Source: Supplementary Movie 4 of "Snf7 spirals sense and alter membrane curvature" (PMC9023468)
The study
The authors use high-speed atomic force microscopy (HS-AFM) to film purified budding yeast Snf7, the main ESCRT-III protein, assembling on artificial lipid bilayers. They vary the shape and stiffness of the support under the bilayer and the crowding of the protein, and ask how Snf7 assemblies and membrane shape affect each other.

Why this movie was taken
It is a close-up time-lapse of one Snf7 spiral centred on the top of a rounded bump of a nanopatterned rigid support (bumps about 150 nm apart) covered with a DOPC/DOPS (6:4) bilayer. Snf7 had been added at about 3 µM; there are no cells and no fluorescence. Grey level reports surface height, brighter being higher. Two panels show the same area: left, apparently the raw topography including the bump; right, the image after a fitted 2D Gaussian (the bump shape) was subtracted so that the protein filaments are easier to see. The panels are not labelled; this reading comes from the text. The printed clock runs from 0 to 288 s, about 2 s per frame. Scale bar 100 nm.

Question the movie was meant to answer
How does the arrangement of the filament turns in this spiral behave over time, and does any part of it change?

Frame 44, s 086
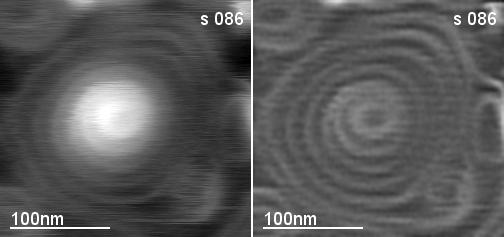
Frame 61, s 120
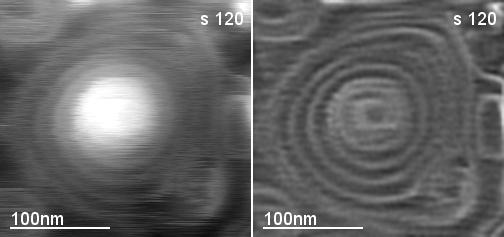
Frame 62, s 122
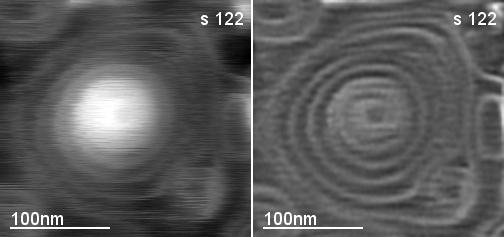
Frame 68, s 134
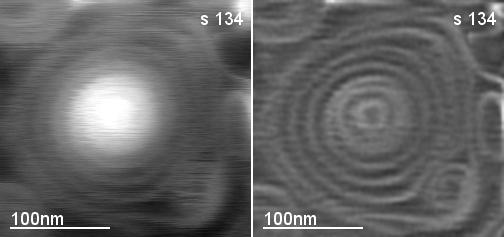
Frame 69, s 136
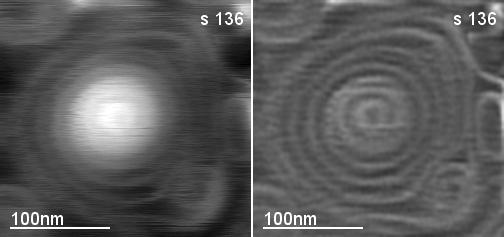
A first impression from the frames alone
One Snf7 turn moves between two radial positions inside an otherwise persistent spiral. Seen (note measurements): the fourth turn lies near 82 nm from the centre until 86 s, near 76 nm by 92-96 s, back at 83-84 nm by 138-140 s, then inward again to about 74 nm by about 210 s. The third turn stays near 55 nm and the other flanks stay in register, so whole-image drift is a poor explanation. The out-and-back move of about 8 nm is roughly half the final turn spacing. Inference: lateral contacts between flexible filaments may offer more than one metastable packing, so a spiral that looks static could be a set of locally switchable turns. The background does not predict reversible switching. Tip pushing remains possible.

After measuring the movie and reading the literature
A "static" Snf7 spiral rearranges, then switches back
In one protein spiral that the authors call unchanging, several neighbouring turns on the upper and right side rearrange within a few seconds, return to nearly the same pattern about 50 seconds later, and then drift into a third arrangement.

What cannot be said comes first: this is one spiral and one sustained out-and-back event, no test for tip force can be run, and no clear repeat was found in three other movies.

Snf7 is the main filament-forming protein of ESCRT-III. The paper uses this movie as its example of a spiral that does not change: "little to no remodeling", "no reshaping". Its map averages filament positions over all frames, which hides time order, although blurred and doubled traces remain at the upper right and centre.

Followed in time, the strong turn at the upper right, about 78 px (nominally nm) from the centre, loses its crest within one to three frames after frame 44 (86 s). Two weak lines near 72 and 83 px take its place. At frame 71 (140 s) the crest is back at 78 px, and from about frame 85 it slides slowly to 70-71 px. The raw panel shows the switches more sharply.

The first reader was right that something reversible happens, and roughly when, but wrong on its form. It is not one turn with two positions. Middle turns return in 4 of 4 upper and right sectors and change back in 0 of 4 lower and left ones. The band at 100-140 degrees and the upper inner turns switch in the same few frames; the two middle bands' scores correlate at 0.81 in frames not used for the templates.

Several results limit this. The return is incomplete at 26-70 degrees (held-out score 0.48, against 0.70 before). Inner turns in the lower half change at frame 48 and do not come back. The affected sectors nearly fill the upper half of the frame, which leaves some room for a scan effect. Against a tip change, neighbouring objects and the outermost band show no matching change, and noise is steady.

My reading is in-plane repacking of a group of neighbouring turns (real rearrangement about 0.85). The cause is untested. Opening and closing of strand pairs is possible, since the paper shows paired and unpaired turns on a soft support with partner proteins, but an outward shift of two turns would look similar.

The nearest known result I opened is the source paper itself, with reversible out-of-plane buckling of the inner ring. What is left as new is a fast, largely reversible in-plane change on a rigid bump. Important earlier HS-AFM work could not be read. Filming several spirals at different tapping forces and scan angles would decide the cause.

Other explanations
Whole-image drift: about 0.02. Registered drift under 2 px; neighbours and 200-260 deg control unchanged.
Gaussian subtraction, running average or display scaling: about 0.02. The switch is sharper in the raw panel.
Tip change or double tip: about 0.08. Against it: neighbours at right, top left and right corner show no matching out-and-back change (before/middle 0.96, 0.89, 0.97), nor does the r 92-112 band; a double-image model reaches R2 0.64 at r 58-90 at the grid edge, while the pre-switch image explains the returned one at 0.92; row noise is 5.3 in both states. For it: the affected sectors lie almost exactly in the upper half of the frame, and a two-image fit does improve the 44-58 and 90-105 bands (R2 0.84 and 0.94), so a slope-specific or scan-position effect is not wholly excluded.
Tip pushing of loosely held turns: about 0.35 as a contributing driver; cannot be tested here.
Filament exchange, breakage or growth: about 0.15; more likely for the third state than for a return to the same radius.
Independent switching of one turn between two radii (first reader): about 0.05; several bands switch together, the middle state has two weak crests and the last move is gradual.

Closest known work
Nearest opened: PMC9023468 (source). Same movie and protein; it reports stability here, and elsewhere paired/unpaired turns, slow densification and reversible out-of-plane buckling of the innermost ring on PDMS. Left as new: a fast, largely reversible in-plane change of several middle turns on a rigid bump, seen in one spiral. Its ref 30 (HS-AFM with tip-cut Snf7 filaments and spiral remodelling) was not found in the open index and not read.
PMC11919738 (opened in passages): fast AFM of Vipp1; dynamic spirals and turns merging into sheets; different protein, no reversible switching in the passages read.
PMC10538557 (opened in passages): Vps60 polymers gain lateral strands with partners, by negative stain; no time-lapse of strands opening in the passages read.
PMC6663469 (search abstract only): Snf7-Vps24 lateral electrostatic contacts; the partner is absent here.

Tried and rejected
Peak tracking alone: rejected, as it jumps between two weak crests. Bimodal radius: rejected. Double-tip model: fitted, inadequate for the altered band but improves neighbouring bands. Neighbours as tip controls: no matching change. Lower inner turns as part of the reversible event: rejected, they do not return. Movies 3 and 6 as repeats: not accepted, because the search was optimised and not registered per spiral. Frames after about 120: not used, the lower part also distorts. Angle 0 kymographs in the right panel: too faint; in the raw panel the 0-45 deg sector does show the event.

